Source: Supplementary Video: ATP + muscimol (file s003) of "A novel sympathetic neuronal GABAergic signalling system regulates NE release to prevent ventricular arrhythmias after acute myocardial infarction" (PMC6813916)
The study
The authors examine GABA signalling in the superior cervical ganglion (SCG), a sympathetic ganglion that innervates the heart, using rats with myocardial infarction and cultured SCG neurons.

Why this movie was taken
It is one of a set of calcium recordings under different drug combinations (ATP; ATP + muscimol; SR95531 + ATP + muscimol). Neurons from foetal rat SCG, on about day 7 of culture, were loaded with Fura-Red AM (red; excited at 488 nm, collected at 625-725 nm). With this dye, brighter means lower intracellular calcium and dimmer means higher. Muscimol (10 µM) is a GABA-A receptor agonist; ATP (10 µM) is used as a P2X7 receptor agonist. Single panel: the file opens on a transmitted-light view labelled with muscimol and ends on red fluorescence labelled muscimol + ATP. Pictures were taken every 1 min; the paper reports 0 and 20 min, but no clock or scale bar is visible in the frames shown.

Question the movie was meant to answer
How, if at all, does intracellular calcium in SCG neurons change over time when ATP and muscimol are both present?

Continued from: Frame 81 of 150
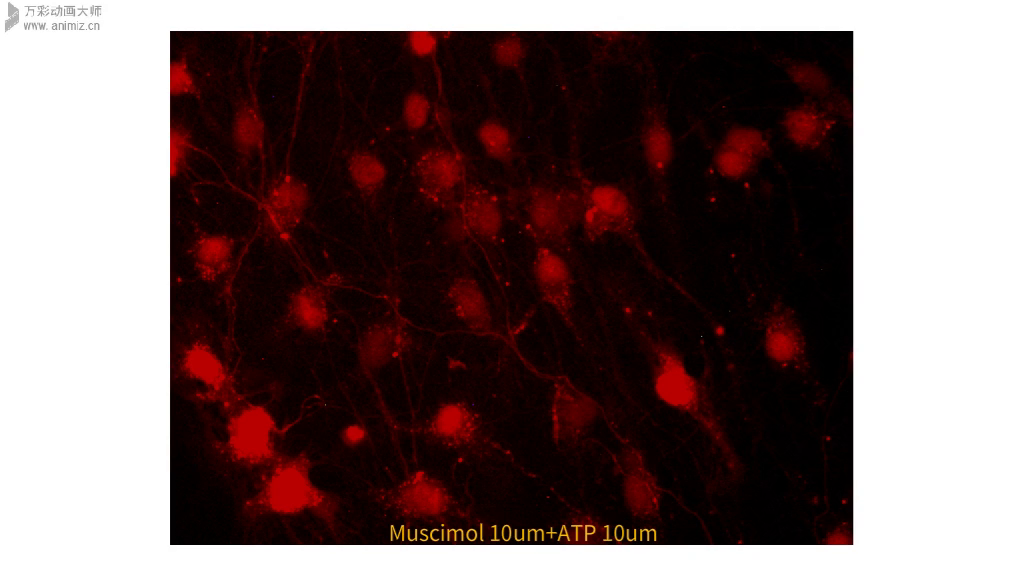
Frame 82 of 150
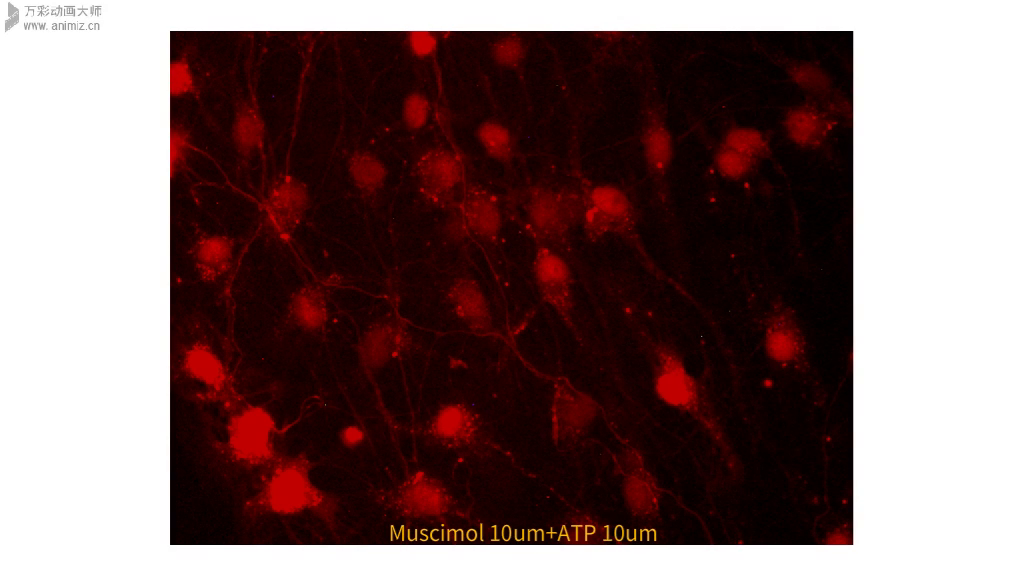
At least two neurons are probably raising cytosolic calcium under muscimol and ATP, in a single step between neighbouring images. The soma at mid-left, beside the long neurite bundle, and the one in the upper left-centre lose diffuse Fura-Red signal, while the saturated somata and cell-free spaces brighten slightly. A loss against that shared shift is unlikely to be illumination. In the mid-left neuron the surrounding puncta stay visible as the core dims, so gross focus change or dye leakage is a weaker explanation, though one image cannot establish how long the rise lasts.

Most neighbours do not follow, so this resembles the scattered events seen before ATP more than a shared P2X7 response. Firing with voltage-gated calcium entry, P2X opening in selected cells, or store release could each produce it. Muscimol has evidently not abolished such activity, if these dimmings are real calcium rises.

The small drifting body moves again, away from the neurite it had reached, so it was not anchored there.

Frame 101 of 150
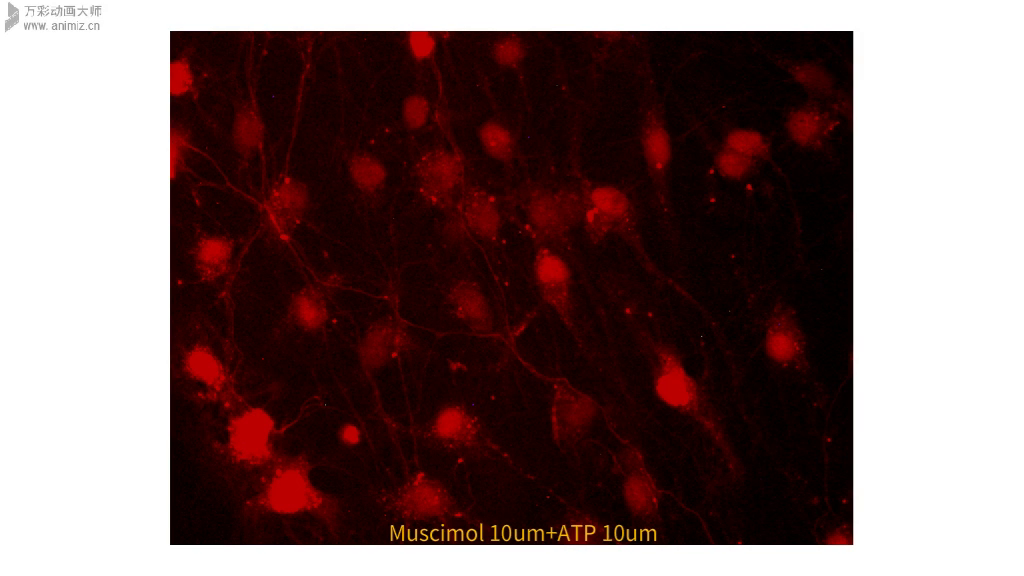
The mid-left neuron beside the long neurite bundle is probably clearing the calcium it had just raised. The core of its soma regains Fura-Red signal in the very next image and then holds steady, so the rise was brief and dye loss is unlikely. The upper left-centre neuron recovers more slowly and only partly over the following images. Calcium extrusion and store uptake therefore still outpace entry with ATP present, as in the events before ATP.

Some neurons still depressed since the shared rise also recover gradually: the soma just below the central cluster, the left neuron with the skirt of puncta and the spindle-shaped soma at upper right brighten, and the lower-right soma begins to. They do so while most somata fade slightly, so shared brightening cannot explain it. The soma left of centre stays low, and the lower-centre soma dims a little at the end, perhaps a new small rise.

No shared, progressive calcium load develops. A fading ATP response, muscimol's chloride shunt or spontaneous activity would all fit, and without an ATP-only comparison this movie cannot separate them. Somata and neurites keep their form, so there is no visible ATP toxicity.

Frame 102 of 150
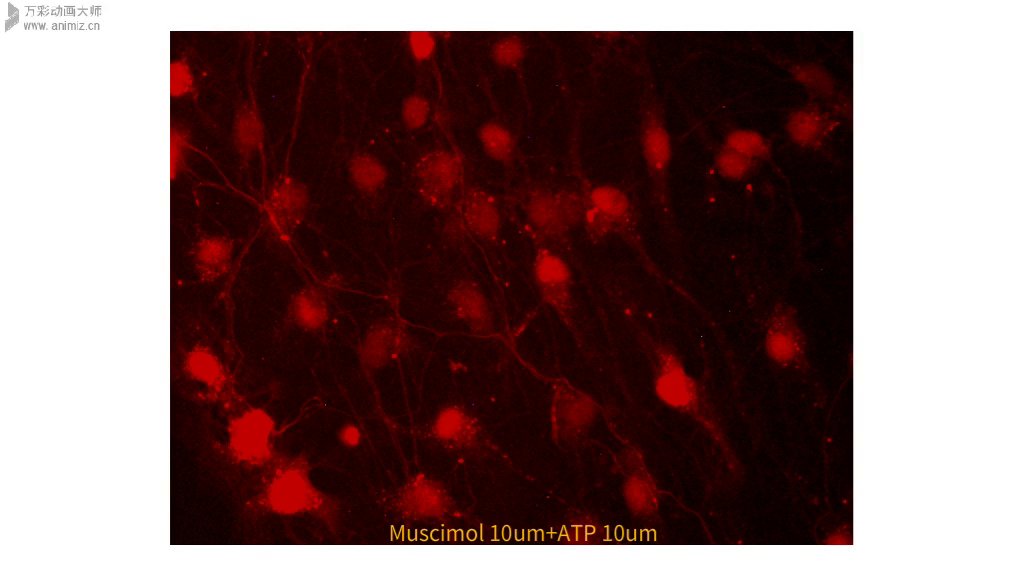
The left neuron with the dense skirt of puncta is probably raising its calcium. The core of its soma loses nearly a fifth of its diffuse Fura-Red signal in one step while its puncta remain, although the cell-free spaces and most of the network brighten slightly, a shared shift that is probably technical. This neuron dimmed and recovered in the shared rise after ATP, so dimming now against the shared shift supports renewed calcium entry or release more than progressive dye loss. Firing through voltage-gated calcium channels, P2X opening or store release could each explain it; one image cannot show how long it lasts.

The mid-left neuron beside the neurite bundle, its nearest neighbour toward the centre, brightens only with the rest of the network and shows no second rise. The lower-right soma brightens somewhat more than the shared shift and is probably still clearing calcium, whereas the soma left of centre does not exceed it. Calcium activity therefore remains local to individual cells. Muscimol has not silenced the left neuron, if its dimming is real, but ATP is not recruiting its neighbours.

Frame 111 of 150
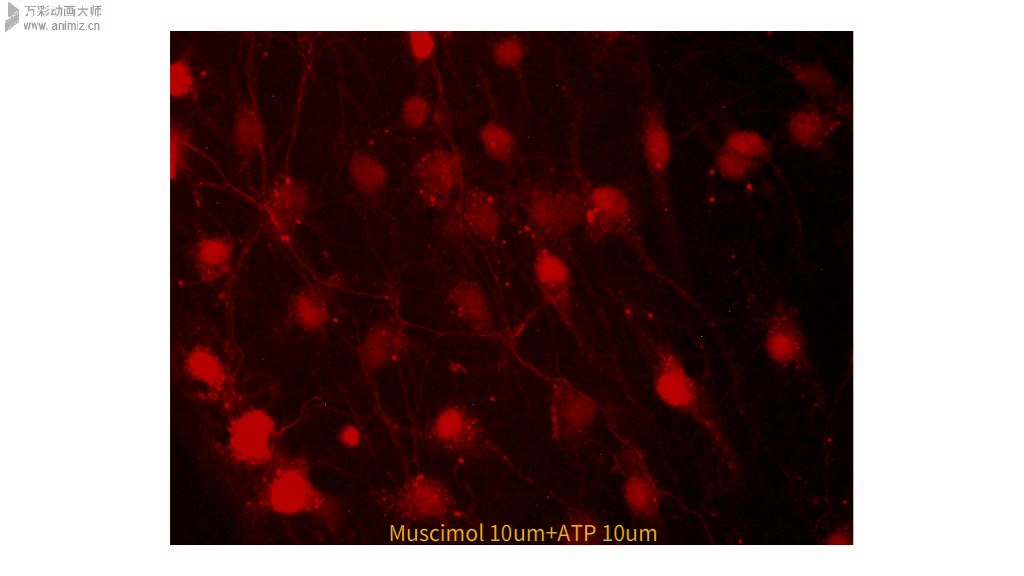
The left neuron with the dense skirt of puncta is probably clearing its latest calcium rise. The core of its soma stays dim for two successive images, then regains Fura-Red signal at the end of the interval, while the saturated somata and most neighbours dim slightly. Recovery against that shared, probably technical shift strengthens the case for a reversible calcium rise. Dye loss could not reverse, although a small focus change could still contribute.

The rise outlasts neighbouring images, so at the stated sampling it probably lasts a minute or more. That is too long for one action potential; repeated firing, prolonged channel opening or store release would fit better, with pumps, exchangers and stores then restoring the resting level.

Partway through, the lower soma of the overlapping pair at upper right dims by nearly a fifth and stays low while its partner holds. This is the cell that was spared when its partner lost signal in the shared rise, so the two probably regulate calcium separately, unless overlap and focus mislead. With ATP still present, the left neuron can lower its calcium again, which argues against irreversible overload but does not show that muscimol is what limits it.

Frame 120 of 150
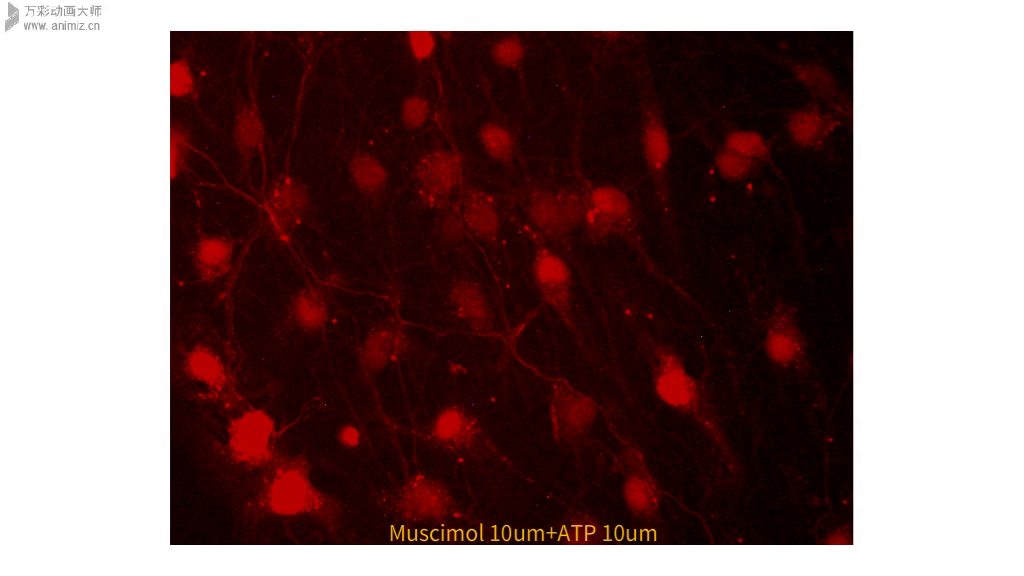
The lower-right soma continues to clear the calcium it raised with its neighbours after ATP, while the other neurons hold steady. Its Fura-Red signal rises a little further than the slight brightening of the network. That brightening is shared by the cell-free spaces, so it is probably technical and not a shared fall in calcium. The slow return over many images suggests a long-lasting calcium load being removed, though slow refocusing on this one cell is possible.

The left neuron with the skirt of puncta keeps its regained signal, so extrusion and store uptake are probably matching whatever calcium still enters, and the mid-left neuron also stays level. The soma left of centre stays dimmer than most, which still fits either a maintained calcium rise or low dye content.

The absence of a second shared rise further weakens the idea of continuing ATP-driven overload in these cells. Muscimol's chloride shunt, a faded ATP response, or a quiet spell between spontaneous events would look the same here. Somata and neurites keep their positions and form, with no visible swelling or loss of dye.

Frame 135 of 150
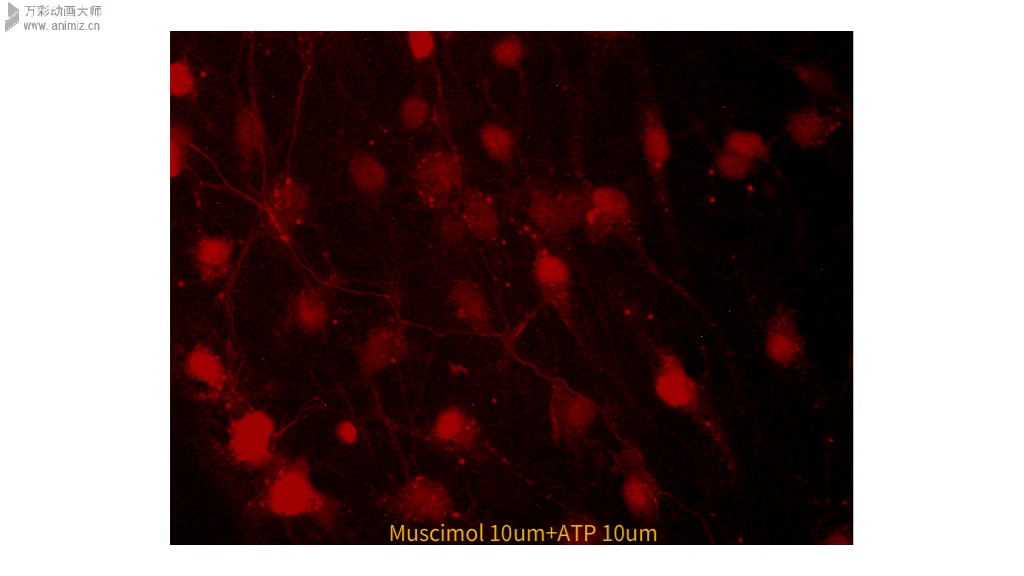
The neuron just below the central cluster probably raises and clears calcium once more, while the rest of the network holds its level. Its soma loses Fura-Red signal for one image, when the whole field is otherwise brightening, and regains it in the next, while the field dims. This is the neuron that did the same under muscimol alone, so it probably tends to fire or release stored calcium in bursts whether or not ATP is named.

At the end of the interval Fura-Red falls across the network, which taken alone would mean a shared calcium rise. However, the cell-free spaces darken too, and the flat, saturated somata at lower left drop as uniform plateaus, so display scaling explains it better. A small shared calcium rise could be hidden beneath that shift. The mid-left neuron, the soma left of centre and the lower-right soma keep their rank.

Calcium entry and extrusion therefore appear balanced in most cells, whether because muscimol shunts depolarisation or because 10 µM ATP opens few P2X7 channels. Somata and neurites keep their form, without the swelling or selective dye loss that overload or large-pore opening might cause.

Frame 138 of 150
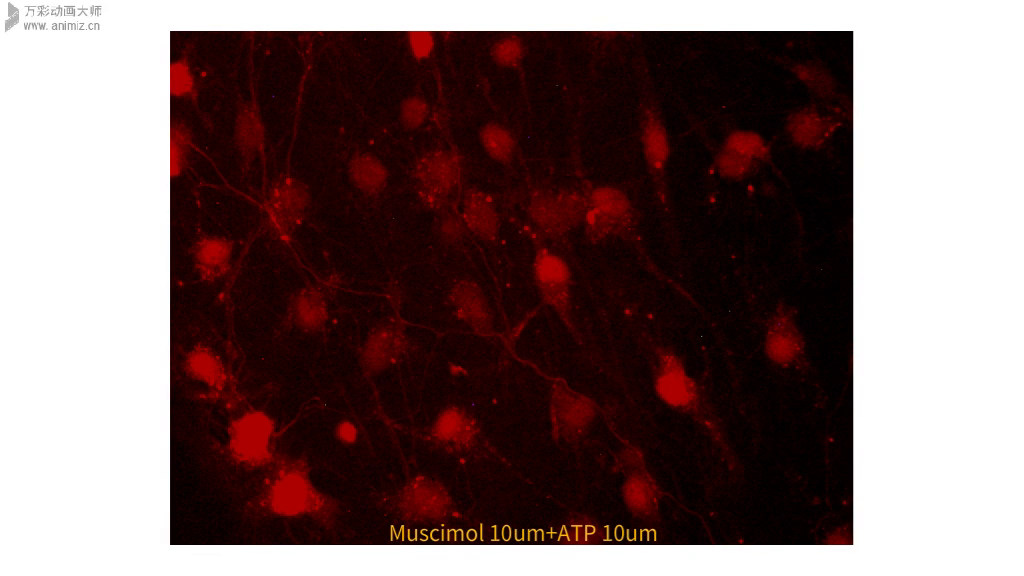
The neurons show no convincing new calcium rise or clearance under muscimol and ATP. Fura-Red brightens slightly in many somata, but the flat, saturated somata at lower left brighten with them, and the puncta and some soma edges look sharper, as in the overlapping pair at upper right. A small illumination or display shift, with a slight change of focus, explains this better than a shared fall in calcium. The partial rebound also supports reading the preceding network-wide drop as technical, since a real calcium load would not be expected to lift in the saturated cells too.

The right-edge neuron keeps its bright core, and the dim soma left of centre stays dim around its puncta. Calcium entry and removal therefore still appear balanced late in the recording. That fits effective chloride shunting by muscimol or weak P2X7 opening at 10 µM ATP equally well.

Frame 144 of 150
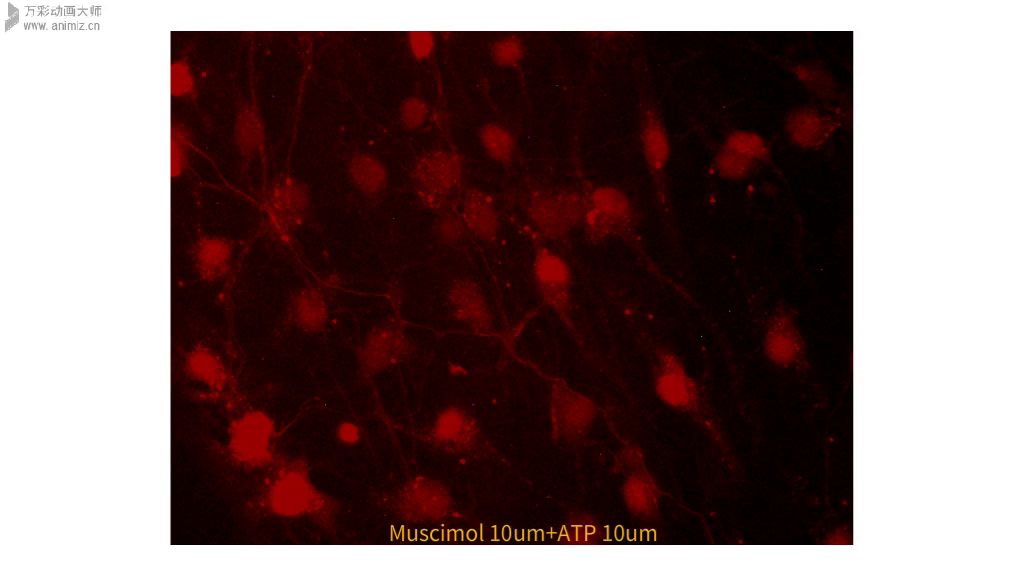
The neurons show no convincing new calcium rise or clearance as the muscimol and ATP recording nears its end. Fura-Red falls in a single step in the brighter somata, which alone would suggest a calcium rise. However, the flat, saturated somata drop with them, while the cell-free spaces get slightly brighter. Every soma falls in proportion to its brightness, which cells with separate calcium control are unlikely to do, so compressed display contrast explains it better, though it could mask a small shared calcium change.

The mid-left neuron beside the long neurite bundle keeps its core relative to its neighbours, and the soma below the central cluster does not repeat its latest rise. The dim soma left of centre also keeps its rank. Somata and neurites remain intact, so calcium removal probably still matches entry. Muscimol's chloride shunt could be holding entry down, but weak P2X7 opening at 10 µM ATP would leave the neurons looking the same.

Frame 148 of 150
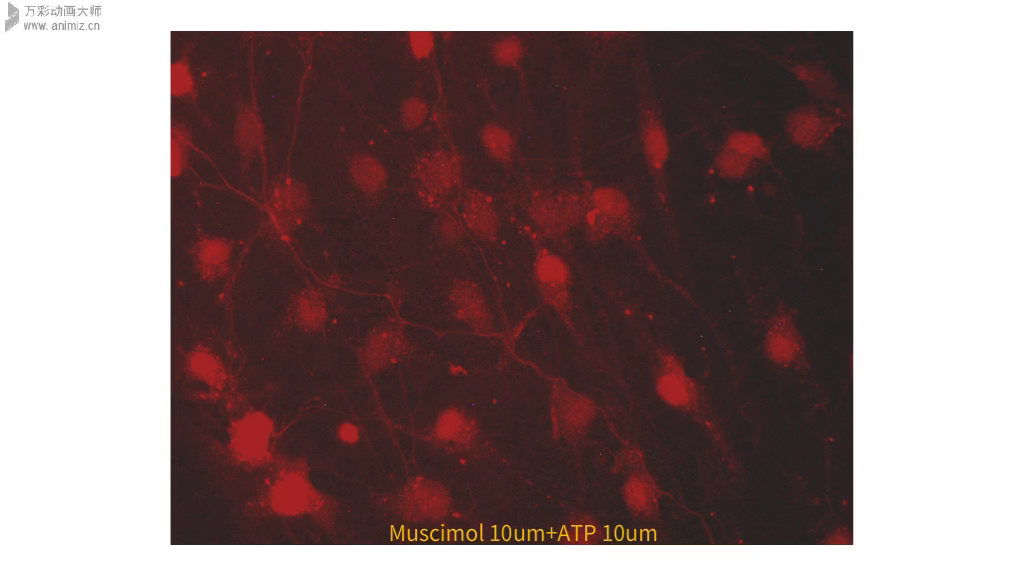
The neurons show no detectable calcium change in these last images under muscimol and ATP. The whole field turns paler, including the cell-free spaces and the saturated somata, as expected from an edited fade-out, so this is not a network-wide fall in calcium. The right-edge neuron keeps its bright core and surrounding puncta, and the mid-left neuron and the dim soma left of centre keep their rank among neighbours.

Across the recording, the neurons kept their form and dye. Soon after the ATP series began, most of them raised calcium together for about three images and then largely recovered; single neurons went on rising and clearing afterwards. Removal by pumps, exchangers and stores therefore still worked with ATP present, and no second shared rise appeared, although saturation, bleaching and brightness shifts could hide a small one. Muscimol's chloride conductance may have shortened an ATP-driven entry, but only the ATP-alone recording and the one with the GABA-A blocker SR95531 can help distinguish this from a weak, self-limiting response to 10 µM ATP.

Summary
Cultured sympathetic neurons balance calcium entry, through voltage-gated and ligand-gated channels, against removal by pumps, exchangers and stores. ATP should promote entry through P2X receptors; muscimol opens GABA-A chloride channels, which can limit depolarisation or, where internal chloride is high, promote it.

The movie has no clock, so times are frame numbers; each image is held for several frames. Neurons are intact in transmitted light at frame 1. With muscimol alone (frames 8–45), six or more scattered somata dim together at frame 18 and recover by 23; single neurons follow (23–42). The label changes to muscimol plus ATP at frame 43 over an unchanged image. After a second transmitted-light view (frame 46), the ATP series starts at 49. At frame 58 most neurons dim: the median soma signal falls about 30% and stays low to 69, then is near 94% of its starting level at 70. Some neurons recover later (74), and the lower-right soma only by about 120. Single cells still rise and clear: the mid-left neuron (82, cleared by 87), a left neuron with a skirt of puncta (102, cleared by 111) and the neuron below the central cluster (127, cleared by 131). Somata and neurites persist to frame 148.

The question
Largely answered for time course, not for cause. With ATP and muscimol together, most neurons show one transient calcium rise (frames 58–69; at least a quarter of the signal lost in 16 of 24 measurable somata), then mostly recover. Dark spaces do not dim with it and some touching or neighbouring cells are spared, so calcium is the best reading, although display, focus and disturbance from adding solution may contribute. Afterwards there is a slow fade to about 70%, roughly at the pre-ATP rate, which fits bleaching, with only single-cell events.

The companion recordings differ. In the unlabelled one, presumably ATP alone, signal halves by the second image and recovers only partly before falling further. With SR95531, muscimol and ATP, it falls by about half after ATP without recovering. This fits muscimol shortening an ATP-driven rise through GABA-A receptors. It is not proof: there is one field per condition, at different cell densities, with uncontrolled brightness and bleaching, and no vehicle or P2X7-blocker recording. P2X7 normally needs far more than 10 µM ATP for full activation (PMC10814008), so other P2X or P2Y receptors may carry the response.

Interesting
1. Under muscimol alone, scattered neurons dim together in a single image (frame 18), by up to about half, and recover in the next. A shared synaptic burst, or depolarisation by GABA-A channels in cells with high chloride, could explain it. High confidence that the signal change is real, moderate that it is network activity. Fast imaging with tetrodotoxin, nicotinic blockers, bumetanide and a drug-free baseline would separate these.

2. The overlapping pair at upper right behave independently: the upper soma loses about half its signal in the shared rise while the lower barely changes (frames 58–69), and the lower dims alone at 107. Receptor expression may differ between neighbours. Moderate confidence, because overlap and focus could mislead. Confocal ratiometric imaging with receptor staining would test it.

3. Bright puncta around somata fade more than neurites do, to roughly 45% of their frame 49 level by 107 against about 60% for neurites. Trapped dye may bleach, move or leave the organelles. P2X7-driven lysosome leakage is less likely: in macrophages it needed 500 µM ATP and was absent at 50 µM (PMC8863609). Low confidence. Test with LysoTracker, focus-locked z-stacks and vehicle controls.

